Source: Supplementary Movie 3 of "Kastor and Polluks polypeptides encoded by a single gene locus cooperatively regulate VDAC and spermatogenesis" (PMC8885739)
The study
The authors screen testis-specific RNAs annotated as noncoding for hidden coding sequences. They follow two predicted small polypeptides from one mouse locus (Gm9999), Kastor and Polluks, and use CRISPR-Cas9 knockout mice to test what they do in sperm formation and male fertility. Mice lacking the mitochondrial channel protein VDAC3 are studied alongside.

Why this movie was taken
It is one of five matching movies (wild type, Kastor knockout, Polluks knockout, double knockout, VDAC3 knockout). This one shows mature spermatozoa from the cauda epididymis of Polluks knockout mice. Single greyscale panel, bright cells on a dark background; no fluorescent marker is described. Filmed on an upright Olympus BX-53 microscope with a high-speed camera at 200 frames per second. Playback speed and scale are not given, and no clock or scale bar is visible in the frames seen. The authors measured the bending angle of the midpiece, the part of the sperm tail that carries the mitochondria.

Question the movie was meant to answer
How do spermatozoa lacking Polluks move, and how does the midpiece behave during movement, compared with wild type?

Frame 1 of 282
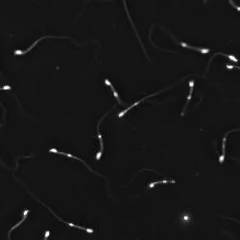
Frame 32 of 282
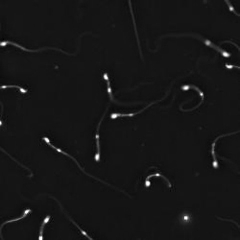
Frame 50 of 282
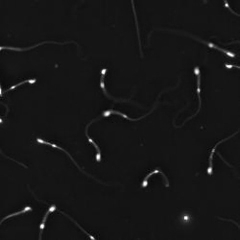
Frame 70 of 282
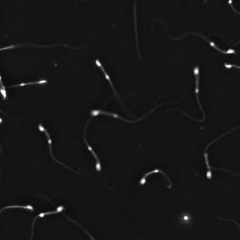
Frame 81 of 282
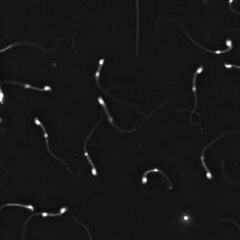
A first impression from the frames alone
Long-lived one-sided bend at or just beyond the bead in slowly advancing, curving cells. Seen: these three cells keep a curve of one sense at or just behind the bead through most of the movie (clearest from about frame 50 to 257), while their short midpieces are often near straight and smaller bends still change farther down the tail. Their headings turn steadily: lower-central and lower-right from pointing down toward pointing right, upper-central from up toward right. None shows the clear whole-body edge-on phase seen in the left-hand cell. The notes treated these bends as separate waves entering the principal piece. A static or slow bend at the midpiece/principal-piece junction, with waves riding on it, explains the persistence better. Established: a constant curvature component makes sperm swim in curves, and rolling normally averages it out. Inference: in some cells a stiff midpiece may move the mean curvature to its distal end, or one dynein set may dominate in cells that cannot roll.

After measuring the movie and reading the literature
Some Polluks-null sperm keep a one-sided tail bend
Three of nine traced Polluks-knockout sperm keep a bend averaging 45 to 61 degrees to one side, just behind the mitochondrial midpiece, through almost the whole clip while the bend still fluctuates; none of seven traced wild-type sperm does, but this difference is too small a sample to prove a link to the gene.

First the limits: rolling, surface sticking and hook side could not be settled here, and a test of all traced Polluks cells against wild type is not significant (p=0.47).

Mouse sperm normally throw bends alternately to each side. In the Polluks-knockout movie, three of nine traced cells barely do so just behind the midpiece. After removing the duplicate every fifth frame, I traced their tails. The tail there averages -45±16, +52±14 and +61±8 degrees. Two cells never reverse; the third does so briefly near frame 65. The averaged curve peaks 4-9 pixels past the bright bead, so "just beyond the bead" is the better half of the first reader's wording. The midpiece averages 0, -18 and +5 degrees. Bending is not lost: variation past the bead is 19-20 degrees, at the low end of the 19-31 in three wild-type cells, but about an offset of 33-41 degrees rather than 1-10.

The reader was right that the bend lasts and that the cells turn. It is not general: five traced cells in the same movie lack it, and a sixth holds a strong bend, then flips.

By the same index no wild-type cell qualifies (0 of 7). One of six Kastor-knockout, four of five double-knockout and one of two VDAC3-knockout cells do, two of them (K2, d2) only over trimmed ranges. The genotype link rests mainly on the double knockout, from one movie and with a threshold set afterwards. Wild-type evidence is mixed. Two turning cells (W4, W5) reverse freely, but W2 leans about 22 degrees for long stretches and changes side halfway. That may be a normal offset hidden by rolling.

The paper reports reduced midpiece bending in all mutants. It reports sharp midpiece/tail bends in Kastor, double and VDAC3 knockouts but not Polluks. In the parts read it measures no curvature beyond the midpiece. The Polluks bend here is a smooth arc, not the kink of Fig. 6a.

The ingredients are known. Non-rolling mouse sperm circle when their beat is asymmetric; KIF9 mutants bend mainly to one side and circle, the nearest case; sheath or calcineurin mutants have stiff midpieces. I did not find the offset placed just past a poorly bending midpiece, in a limited search.

Best reading: a real offset in a subset of cells. A link to the stiff midpiece is plausible, about even odds. Passive shape versus one-sided motor activity is undecided. Demembranated cells without ATP would tell: a structural bend should survive.

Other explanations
1. Ordinary asymmetric beating in cells that happen not to roll, unrelated to genotype.
For: non-rolling normal mouse sperm circle because of waveform asymmetry (PMC4354980); 5 of 9 Polluks cells lack the bend; W2's offset changes side as a roll would produce; one movie per genotype.
Against: 0 of 7 wild-type cells reach the index, including turning W4 and W5; 4 of 5 double-KO cells do.
About 0.4. Rolling was not measured, so this remains the main rival.

2. A mild form of the static midpiece/tail bend reported for Kastor KO, double KO and VDAC3 KO.
For: same place.
Against: no excess of bent cells in Polluks KO (Fig. 6b); here a smooth, fluctuating arc lies beyond the bead.
About 0.2 for A-C; higher for double KO and VDAC3 KO.

3. Separate successive waves entering the principal piece.
Against: no reversal at the junction in B and C over 226 frames, although B oscillates at about 29 frames. A large slow bend that later flips does occur in E, and slow swings occur in F.
Below 0.1 for B and C; about 0.15 for A.

4. Tracing, focus or duplicate-frame artefact.
Against: overlays, duplicates removed, and the same tracer finds reversal in D, W2, W5 and K3.
Below 0.05.

5. Surface adhesion holding the tail. A-C move slowly (42-61 px). Not tested.
About 0.1.

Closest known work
Nearest: PMC7136151 (KIF9, opened): mutant mouse sperm mostly bend to one side (pro-hook stall in 105 of 153) and circle. Same: one-sided bending and turning. Differs: central-pair protein, no sheath defect in the passages read, no offset mapped to the midpiece end. Left as new: only the place (just past a little-bending midpiece) and the genotype.

PMC12218091 (CCDC112, opened): mitochondrial-sheath defect, stiff midpiece, curvature kymographs with disturbed waves. Closest defect and method; no lasting junction offset in the passages read, figures not viewed.

PMC8885739 (source, opened): poorly bending midpiece in Polluks KO; static kinks in the other genotypes.

PMC4354980 (opened): normal non-rolling mouse sperm circle through waveform asymmetry.

PMC8536318 (SPATA33/calcineurin, opened): inflexible midpiece; no one-sided junction bend in the passages read.

PMC9941515 (ODF4, opened): static hairpin with immotile midpiece and motile principal piece.

PMC8017931 (ARMC12, opened): abnormal tail bending with sheath defect; VDAC3 interaction.

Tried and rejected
- Needed but not done: rolling per cell, adhesion, wave propagation speed, tracer noise on a still tail, blind choice of cells. Cells were hand-picked and A-C were nominated beforehand.
- Hook versus anti-hook side: not resolved in 240-px frames.
- First tracing used wrong start coordinates and was discarded.
- Tracks that left their cell (W1 after about frame 50, W4 after 165, K1 after 120, d3, first-pass W7) were cut or dropped, so some wild-type tracks are short (W1 40, W7 73 frames).
- Range choices matter: E, K2 and d2 pass 0.85 only with flips or tracking-poor stretches cut.
- "No reversal in 60 frames" does not discriminate: 75% of windows in wild-type W2, 38% in W3, 33% in W8.
- Turning opposite to the bend: 10 of 10 biased cells, but also most unbiased ones, so not specific.
- All Polluks versus WT p=0.47; WT+Kastor versus the rest p=0.027, grouping chosen afterwards, cells not independent.
- Hz values assume one movie frame equals 1/200 s, which is not stated.

